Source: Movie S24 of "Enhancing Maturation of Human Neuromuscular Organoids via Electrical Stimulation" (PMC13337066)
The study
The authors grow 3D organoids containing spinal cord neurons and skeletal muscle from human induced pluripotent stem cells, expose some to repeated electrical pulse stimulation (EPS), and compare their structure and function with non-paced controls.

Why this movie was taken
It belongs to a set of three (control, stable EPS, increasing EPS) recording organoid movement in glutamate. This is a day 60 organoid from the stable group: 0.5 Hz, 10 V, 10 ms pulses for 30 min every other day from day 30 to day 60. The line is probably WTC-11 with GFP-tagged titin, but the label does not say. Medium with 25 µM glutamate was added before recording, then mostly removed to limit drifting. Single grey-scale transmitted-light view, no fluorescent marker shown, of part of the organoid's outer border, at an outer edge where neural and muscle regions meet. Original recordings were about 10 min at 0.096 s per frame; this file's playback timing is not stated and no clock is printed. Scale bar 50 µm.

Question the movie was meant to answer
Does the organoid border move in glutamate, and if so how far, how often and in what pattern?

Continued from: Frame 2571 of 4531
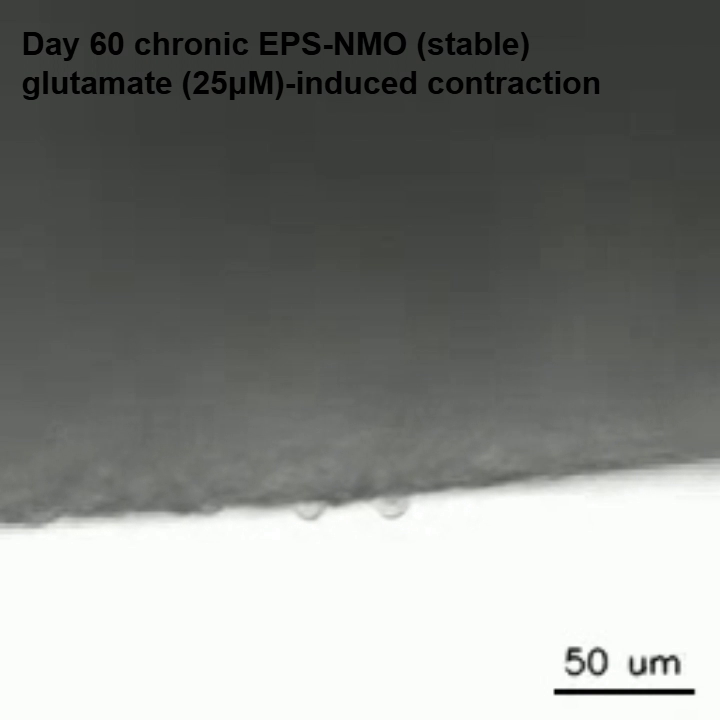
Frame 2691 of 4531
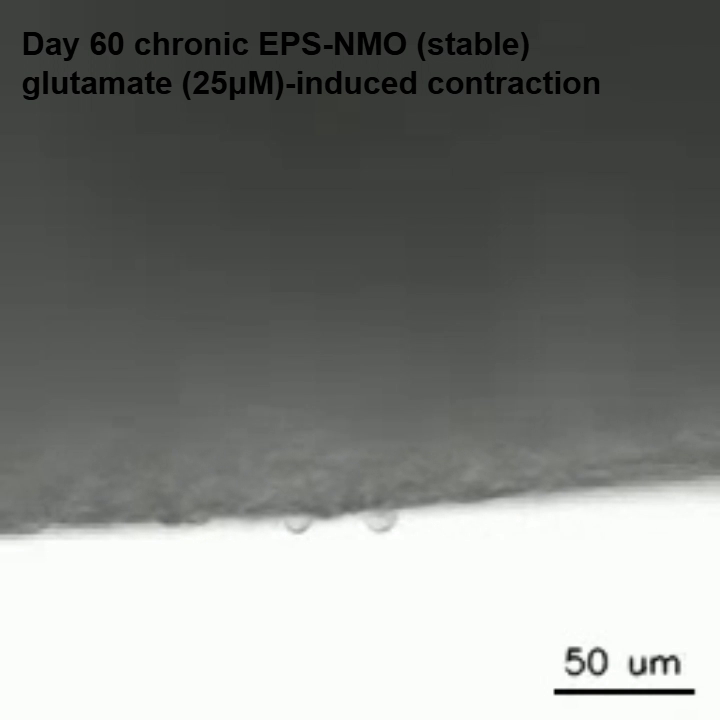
The muscle has released the residual pull left by the last contraction, and the organoid has settled back near its earlier resting position. Over about 11 s at the original frame rate, the border moves outward roughly 6–7 µm at its smooth end and 4 µm at its roughened end, while the projections slide about 4 µm toward the roughened end. This closely reverses the mild displacement noted at frame 2551, confirming it was not permanent drift.

Most of the return takes place in the first 2 s or so, then fades to about 1 µm or less over the last few seconds. Fibres still partly active probably let go as calcium was cleared and cross-bridges detached, followed by viscoelastic recoil, though recoil alone could look similar. The projections keep their spacing, so the rim is again carried.

About 12 s have passed since the peak of this pull without a strong contraction, longer than the roughly 7 s that separated the earlier intermediate one from the second strong withdrawal. One such comparison cannot say whether smaller events lead into a full burst.

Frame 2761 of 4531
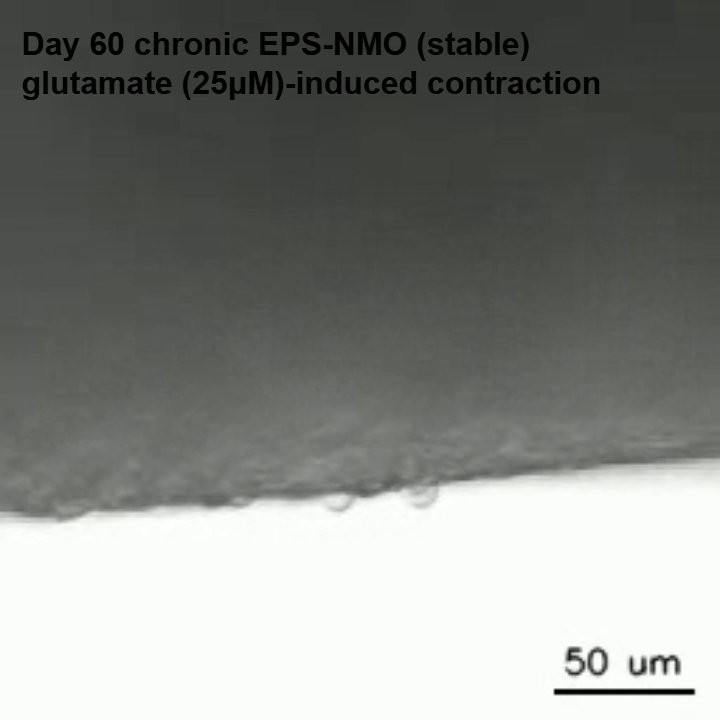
The organoid's muscle has probably fired its third strong contraction. Within less than 1 s at the original frame rate, the border is pulled roughly 55 µm into the tissue at its roughened end and 65–70 µm toward its smooth end, blurring the projections out of recognition. It comes about 104–105 s after the second, the same interval as between the first two, so a slow intrinsic rhythm now looks more likely than chance disturbance. Motor neuron networks probably burst together, then need time to recover from synaptic depression or after-hyperpolarisation, although spontaneous muscle activity remains possible.

Relaxation is under way by 2 s, and the border covers most of the way back by about 5.5 s, then slows as calcium reuptake gives way to viscoelastic recoil. It is still some 4–8 µm short, with the projections about 15 µm toward the smooth end at unchanged spacing.

This burst follows the smaller contraction by roughly 13 s, as the second followed its own by about 7 s. Smaller events may be partial recruitment as excitability builds, though two cases could be coincidence.

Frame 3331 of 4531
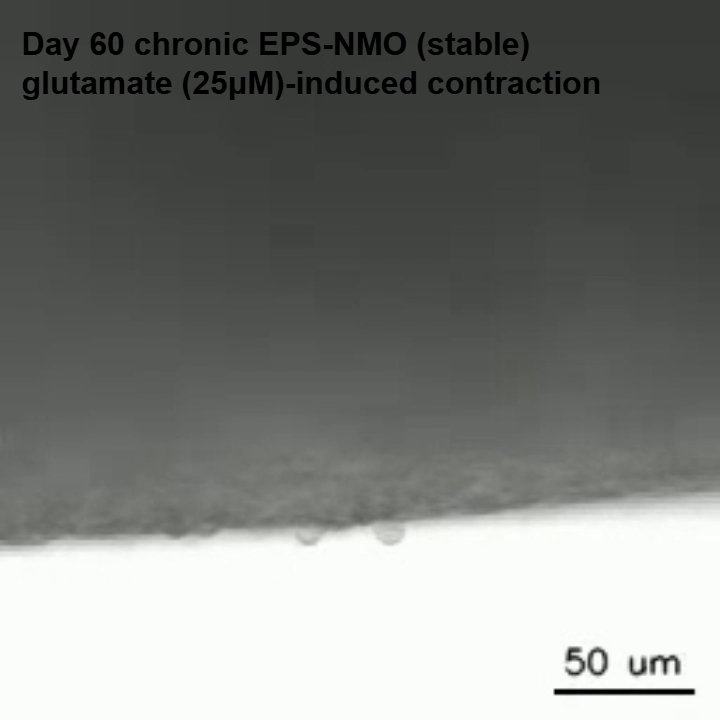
The organoid's muscle has relaxed from its third strong contraction, and the tissue is recovering as it did after the first two. Over the first 9 s at the original frame rate, the border moves outward about 5–8 µm and its projections slide 7 µm toward the roughened end. It then gains only about 4 µm over the next 46 s. The projections keep their spacing, so the rim is again carried. Remaining fibre tone is probably fading, with viscoelastic recoil of cells and matrix making up the slow tail.

One weak twitch probably interrupts this recovery: about 12 s into the interval the border is pulled in 1–3 µm, most at its smooth end, and is back within about 1.5 s. That is the tilt of the earlier small events, so a few fibres can still be activated soon after a strong burst.

The border now lies about 4 µm beyond its position before this contraction, which simple elastic return would not explain. Slow drift is probably superimposed, or each contraction leaves the tissue slightly displaced.

No large withdrawal follows for about a minute, fitting a recovering motor neuron network between bursts. If the rhythm holds, the next strong contraction would come roughly 45 s from now, but regular timing alone would not prove glutamate drives it.

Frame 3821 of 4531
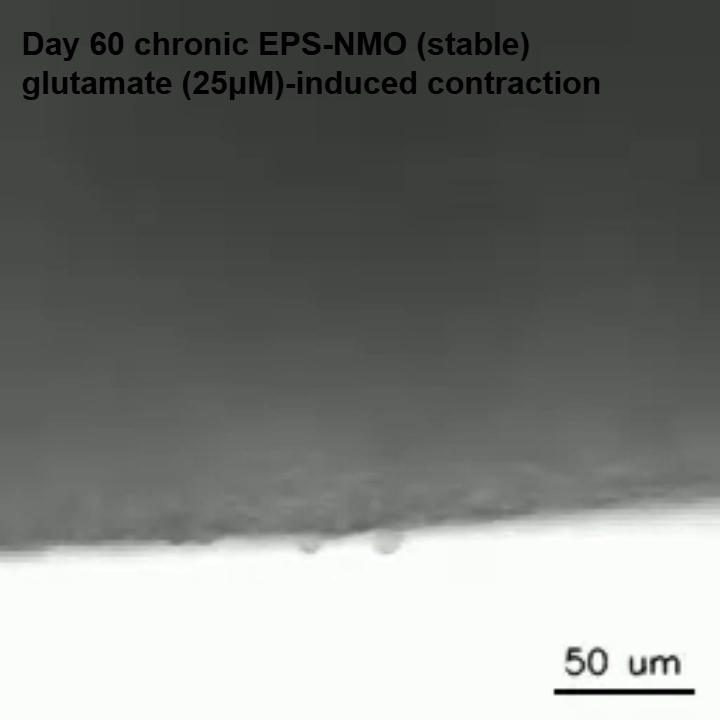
The organoid's muscle has stayed quiet for another 47 s at the original frame rate, and the strong contraction I expected at about 45 s has not appeared. Roughly 108 s have passed since the third one began, against about 105 s between the earlier ones, so the burst is only a few seconds late. A slow neuronal rhythm would normally vary by that much, because recovery from synaptic depression or after-hyperpolarisation is not clock-like. The delay therefore neither breaks the rhythm nor confirms it.

The border creeps outward about 3 µm along its whole length, slower than the 5 µm of the preceding 46 s, with no clear return. The projections ride with it at almost the same spacing and the slope holds, so the rim is again carried. Fading viscoelastic recoil plus drift fits. No partial contraction is seen either, but the compared moments lie about 8 s apart, so brief twitches could be missed.

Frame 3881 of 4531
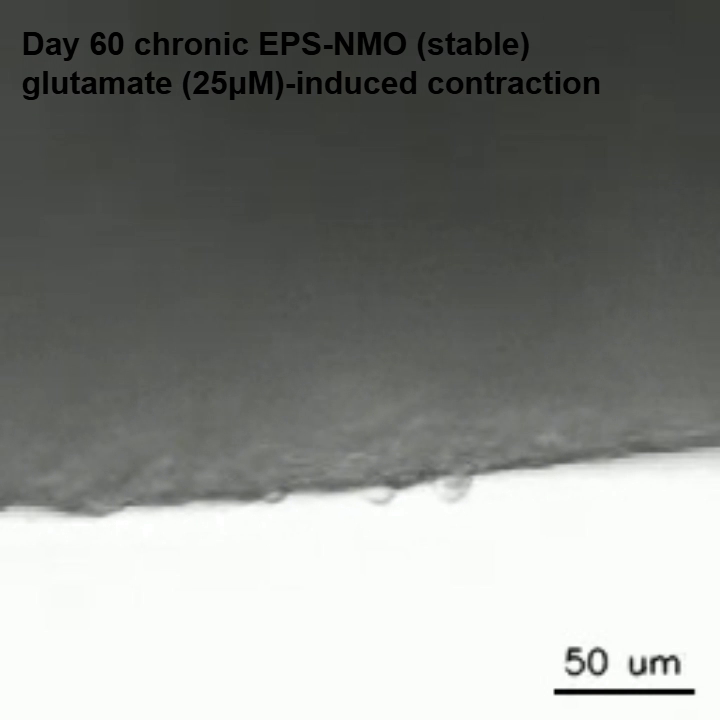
The organoid's muscle has probably fired its fourth strong contraction, about 109 s after the third at the original frame rate, so the rhythm persists with only a few seconds' delay. Within 1 s the border is pulled roughly 55 µm into the tissue at its roughened end and nearly 70 µm at its smooth end, tilting as before. Such regularity favours a network of motor neurons that bursts together and then recovers, although a muscle pacemaker or neurons firing without glutamate remain possible.

The pull holds for about 2 s, probably because repeated firing keeps calcium raised in the fibres. The roughened end starts returning first, then most of the recoil comes between about 3 and 5 s and slows. At the end, about 5 s after onset, the border is still 12–20 µm short and the projections lie about 25 µm toward the smooth end at nearly unchanged spacing. At the same delay the third was 10–16 µm short, so this recovery is only slightly slower.

No smaller contraction was seen beforehand, which weakens my idea of a partial-recruitment build-up, though a brief one could be missed.

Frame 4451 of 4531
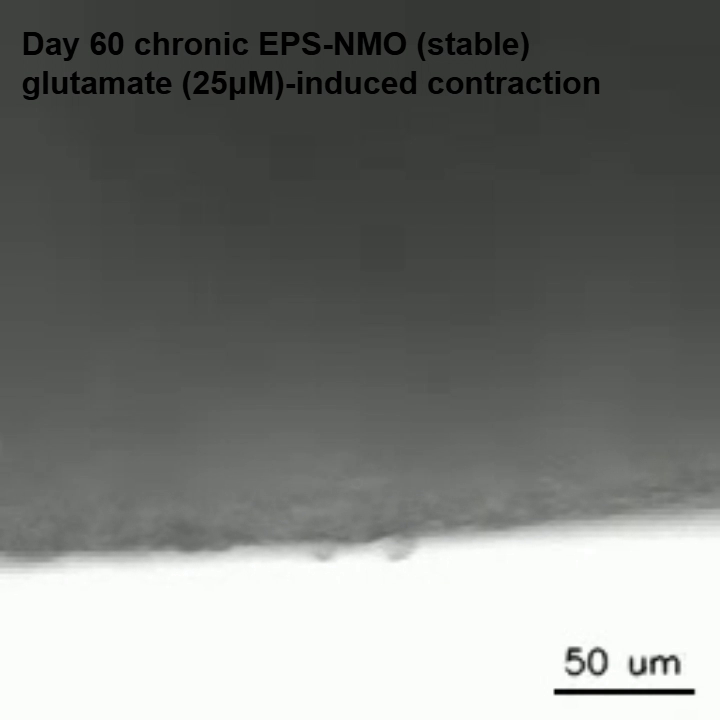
The organoid's muscle has let go of its fourth strong contraction, and the tissue has recovered as fully as after the others, so the lag noted at frame 3881 was a delay, not a failure to relax. In the first 9 s at the original frame rate, the border returns about 12 µm at its roughened end and 18 µm at its smooth end, undoing the tilt, while the projections slide roughly 13 µm toward the roughened end. Over the next 46 s it gains only about 4–5 µm, nearly stopping. Residual fibre tone is probably fading first, leaving slow viscoelastic recoil and perhaps drift.

The border ends a few micrometres beyond its position before this contraction, as after the third. No withdrawal is caught in this minute, fitting the usual silent period between bursts. With a spacing of 105–108 s, a fifth contraction would fall after the file ends. The rhythm suggests a recovering motor neuron network, but its dependence on glutamate remains untested.

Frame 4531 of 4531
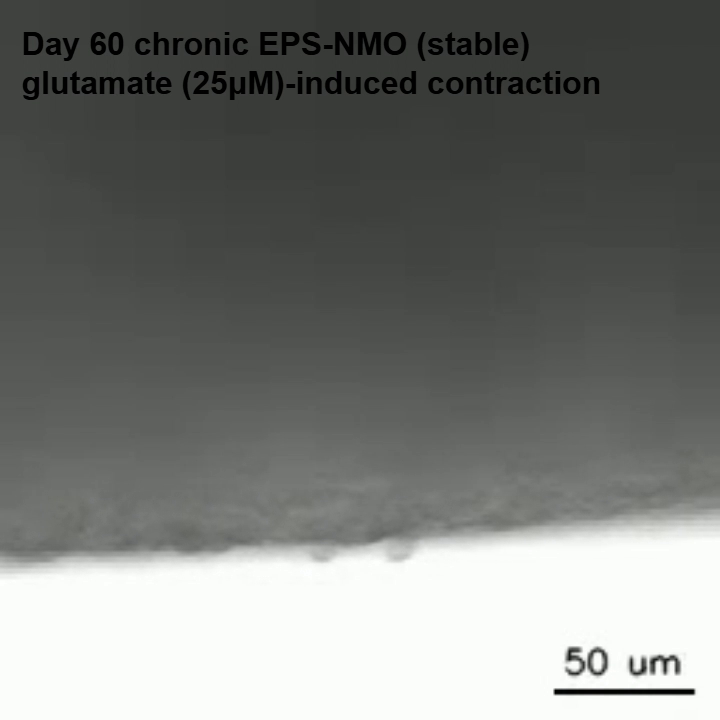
The organoid's muscle stays relaxed to the end of the file. Over these last 8 s or so at the original frame rate, its border and projections shift by less than 1 µm, too little to separate fading recoil from drift. About 68 s have passed since the fourth strong contraction began, well within the 105–108 s spacing, so the quiet fits motor neurons still recovering between bursts, though a brief twitch could be missed.

Overall, this border does move in glutamate. Four strong withdrawals of about 50–70 µm each develop within roughly 1 s, return mostly over several seconds and end in a slow creep, with a few smaller pulls of about 2–14 µm between them. The reversibility and regularity favour coordinated muscle contraction, probably paced by a bursting neuronal network. Neither glutamate dependence nor an effect of the electrical training can be judged from this organoid alone: that needs untreated or synapse-blocked recordings and non-paced controls.

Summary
The organoid joins spinal neurons to skeletal muscle, so its border can report muscle force. Motor neuron firing would be expected to release acetylcholine, raise calcium in the fibres and shorten them. Neither firing nor calcium is visible here. Times assume 0.096 s per frame.

The border crept outward at about 0.2 µm per second until about 50 s, then probably contracted strongly, withdrawing about 45–55 µm within roughly 1 s. Similar contractions began near 154, 258 and 367 s. Each was about 80% recovered 5–7 s after onset and 90% recovered by about 6–10 s, with a slow creep lasting much longer. Calcium clearance and cross-bridge detachment probably explain the quick phase, viscoelastic recoil and then drift the tail.

Smaller pulls of about 7–14 µm peaked near 148 and 246 s, and weak ones of about 1–4 µm near 116, 138 and 277 s. Faint slides of about 2 µm along the margin near 28 and 76 s are less certain. In most events the smooth end moved most and the rim was carried rather than puckering, so deeper muscle probably did the work. By the end, at about 435 s, the border was quiet and lay some 45–50 µm farther out than at the start.

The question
The border does move in glutamate. Four large withdrawals of about 45–70 µm recur every 104–109 s, each with a fast onset and slower return, plus at least five smaller events and a slow outward creep. Frames 511–521, 1601–1611, 2691–2761 and 3821–3881 show the strong withdrawals. Frames 1091, 2181, 3331 and 4451 show recovery.

The movie answers distance, frequency and pattern fairly clearly for this stretch of border. Large distances are approximate because the edge bends and defocuses, small twitches may be undercounted, and true timing depends on the frame rate.

It does not show that glutamate causes the movement. The study's movie of a day 60 stable-EPS organoid contracting spontaneously contains one withdrawal of similar size, about 50 µm, so contractions this large can occur without it. In the glutamate movies of the companion groups, the non-paced control withdraws twice by about 10–15 µm, and the increasing-EPS organoid three times by about 15–45 µm at uneven intervals. This organoid therefore moves more and more regularly, but with one example each, training cannot be separated from differences between organoids or the stretch of border chosen.

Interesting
1. The strong contractions have a regular interval of roughly 104–109 s. This could reflect a neuronal network that bursts and then recovers, or a slow muscle pacemaker. In other human sensorimotor organoids, spontaneous contractions were blocked by curare and botulinum toxin, so motor neurons drove them (PMC8346474). In isolated embryonic chick cord, spontaneous bursts leave a long after-hyperpolarisation, and bursting resumes even with glutamate receptors blocked (PMC7340840). I am fairly sure of the regularity, with only three intervals, and unsure of its source. Calcium imaging of neurons and muscle, with nicotinic and glutamate receptor blockers, would separate these.

2. Contractions come in graded sizes, and the two intermediate ones came about 7 and 13 s before a strong one. Partial recruitment as excitability builds is possible, but none was seen before the first or fourth, and weak twitches also occurred far from any strong event, so confidence is low. Longer recordings with every frame tracked, plus electrode recordings, could test whether small events predict large ones.

3. The resting border ends about 45–50 µm farther out, with the smooth end displaced slightly more. The creep is fastest before the first contraction seen, apart from the seconds just after each contraction, and later slows. Other organoids in the set creep in the same decelerating way, including the one recorded without glutamate, before its only large contraction. Settling or drift is therefore the likeliest cause, and the changing look of the rim's projections suggests slow rolling or a focus change as well. A small lasting shift from each contraction is not excluded. Whole-organoid imaging with fixed reference beads, with and without a myosin inhibitor, would test it.

